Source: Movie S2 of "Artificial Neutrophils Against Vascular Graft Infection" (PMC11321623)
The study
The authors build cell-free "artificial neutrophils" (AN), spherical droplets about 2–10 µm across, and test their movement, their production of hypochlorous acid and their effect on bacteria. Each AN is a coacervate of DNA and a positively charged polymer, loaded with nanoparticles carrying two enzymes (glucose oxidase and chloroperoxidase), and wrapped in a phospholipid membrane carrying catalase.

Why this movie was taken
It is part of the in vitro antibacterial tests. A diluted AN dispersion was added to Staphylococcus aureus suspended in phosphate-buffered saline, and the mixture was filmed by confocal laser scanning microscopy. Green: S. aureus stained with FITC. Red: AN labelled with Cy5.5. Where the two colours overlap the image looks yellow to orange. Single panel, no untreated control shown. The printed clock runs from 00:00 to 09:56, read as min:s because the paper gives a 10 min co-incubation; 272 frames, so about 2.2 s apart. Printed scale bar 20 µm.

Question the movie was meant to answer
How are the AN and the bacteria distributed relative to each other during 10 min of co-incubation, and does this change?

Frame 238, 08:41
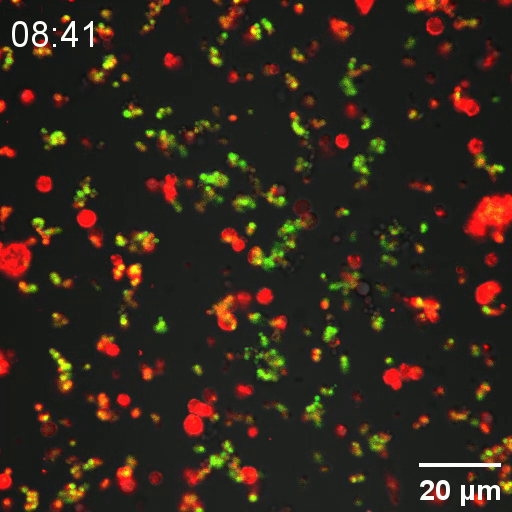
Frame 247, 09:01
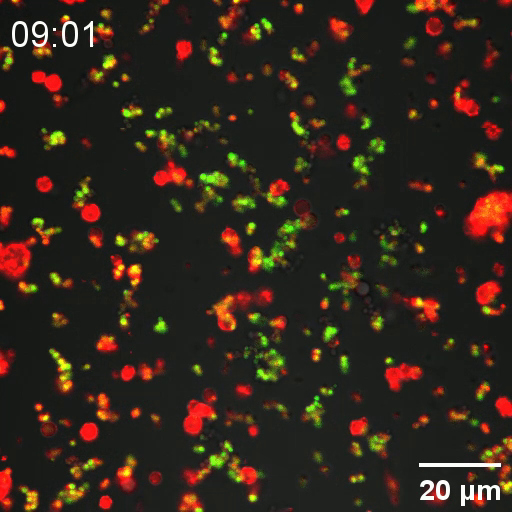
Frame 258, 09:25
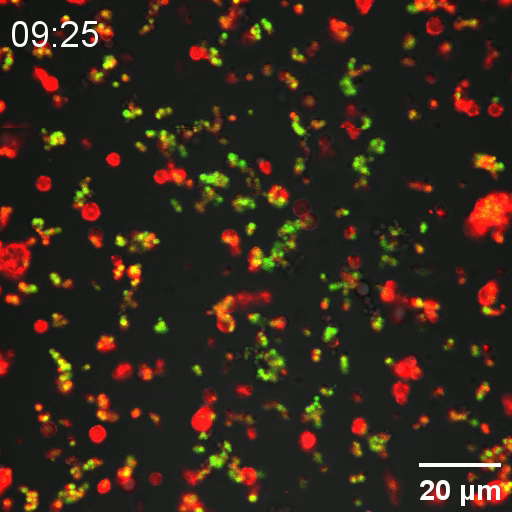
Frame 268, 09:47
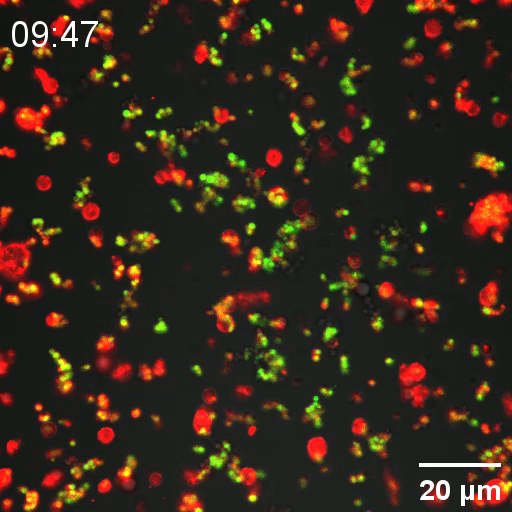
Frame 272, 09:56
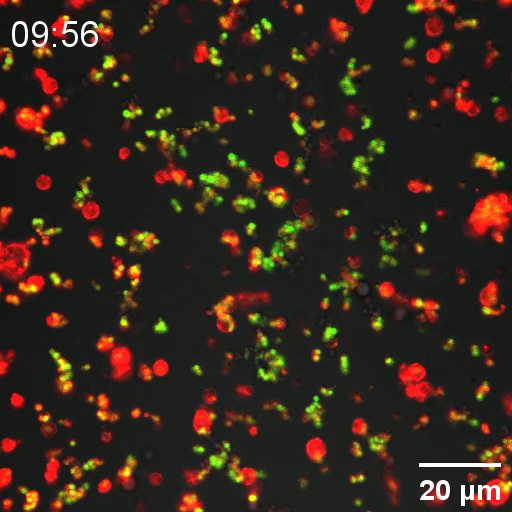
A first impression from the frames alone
An AN resting on the rim of a coccus cluster appears to spread over it within seconds. Seen: a Cy5.5-rich AN sits on the rim of a fixed cluster. Strong Cy5.5 then goes from about a quarter of the FITC area at 09:01 to nearly three-quarters by 09:14, and the cover persists to the end. Known: coacervate liquids can wet charged surfaces. Inference: a membrane gap could expose polycation-rich core that wets the bacterial wall, a passive physical parallel to engulfment. The delay between resting and spreading suggests a trigger, such as local membrane failure. One focal plane cannot separate covering, enclosure and overlap in depth.

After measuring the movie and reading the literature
Artificial neutrophil slides onto bacteria, does not spread
In one event, an artificial neutrophil that had settled beside a small clump of bacteria slipped about 1.5 µm onto it with its area unchanged, so the growing colour overlap reflects movement rather than a droplet spreading over the bacteria.

The tests that would settle contact between this AN and the bacteria (z-sections, a membrane label, quenching) cannot be run on this film. What can be tested is whether the AN spreads or moves, in one event.

The cluster is a short chain of FITC-stained cocci above two faint rimmed AN near the centre. A Cy5.5-rich AN enters as a grey out-of-focus disc at 08:41, brightens within a few frames, meets the upper rim, and rests there until 09:01. Over the next 11-13 s the share of bacterial area under strong red rises from 0.18 to 0.63 and ends near 0.75. The rise holds for nine of nine threshold pairs, so the colour change is real.

The reading of it as spreading fails. After subtracting the cluster's earlier red, the AN's area is 218 px before and 224 px after, while its centre moves 1.5 µm. The place it left darkens and an internal dark spot moves with it. Moving the earlier image of the AN, with coarse rotation, predicts the overlap at 09:14 as 0.64 against 0.63 measured. Synthetic spreading would have added 51-67% to the area. Some measurements lean the other way: summed red rises about 10%, area change ranges from -8 to +24% with threshold, and the rigid fit is imperfect. Slight deformation, or a small change in focus, is therefore possible; spreading of the claimed size is not supported.

What is seen is an intact-looking body moving onto, or over, the cocci. The cause is untested. Settling, weak flow and adhesion would all do; no field-wide jolt coincides, though 7 of 24 bright objects shift in that interval. Membrane failure is not needed to explain the delay, and nothing here shows the membrane separately.

How common is it? Of 127 automatically detected landings, two gained marked overlap after arrival: this one, and one that moved 11 px while shrinking. Neither supports spreading, and two events do not support a general rule. A third site changes shape while a second particle lands, and stays ambiguous.

After about 09:25 the brightest coccus moves 0.5 µm and the cluster brightens by a third, by coupling to the AN or by tilting into focus. FITC is not dimmed under the red, so there is no sign of enclosure.

The source paper already reports AN gathering at the bacteria and rising colocalization, read as adhesion and capture (Figure 4F). Coacervates holding bacteria or taking them up through an opened membrane are also known. Only the path of one AN is left as new, and the spreading claim should be dropped. The other movie shows no bacteria.

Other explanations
1. Wetting or spreading of exposed core after membrane failure: 0.05. For: small area increases at some thresholds. Against: these are well below the synthetic controls, the origin empties and the outline rounds. The paper gives a slightly negative AN surface (zeta -7.92 mV); no membrane label is shown.
2. Engulfment by translation, cocci sinking into an AN of unchanged outline: 0.07. For: stable overlap and a 0.5 µm coccus shift. Against: red is not consistently lower where FITC is high (red-green correlation -0.15 to 0.46), and FITC of the brightest coccus stays 230-251 while red over it rises from 114 to 219 at 253. That fits overlap in depth or surface contact as well.
3. A growing optical section as the AN sinks through focus: 0.03 as sole cause. Explains arrival (area 17 to 210 px, frames 238-241) and may add the small area changes; it does not explain the emptied origin.
4. A second AN landing: not favoured; summed red rises only about 10%.
5. Stage drift: excluded.

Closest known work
Nearest: PMC11321623 (source paper, opened): AN adhesion, capture and colocalization with the same bacteria in the same film. What is left as new is only the path of one AN (rest, then 1.5 µm slip). PMC9910039 (opened): review describing P. aeruginosa trapped at the surface of PDDA/ATP coacervates, and yeast-membrane-coated coacervates opened by mechanical agitation to take up E. coli; similar to the mechanism the first reader imagined, but with an imposed aperture, and not seen here. PMC6519160 (opened): colloidosomes engulfed through gaps in an emulsion-droplet shell; no bacteria. PMC11063173 (opened): wetting and engulfment between DNA coacervates, up to 11 days; no bacteria. PMC9354246 and PMC9097475 (not opened, abstracts only): coacervate wetting of liposomes; triggered protocell capture.

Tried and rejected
A tight box around the cluster made red area appear to grow from 87 to 218 px, because the AN entered the box; a box holding the whole AN removes this. A field-wide flow pulse: not seen. My first list of other landings mixed AN, clumps and later arrivals. One of them, near (228,321) in frames 204-214, does change from a disc to a shape filling the gap between cocci, but a second disc arrives at the same time, so it is neither clean spreading nor a clean repeat; I withdraw it as a repeat. The systematic screen did not list it.

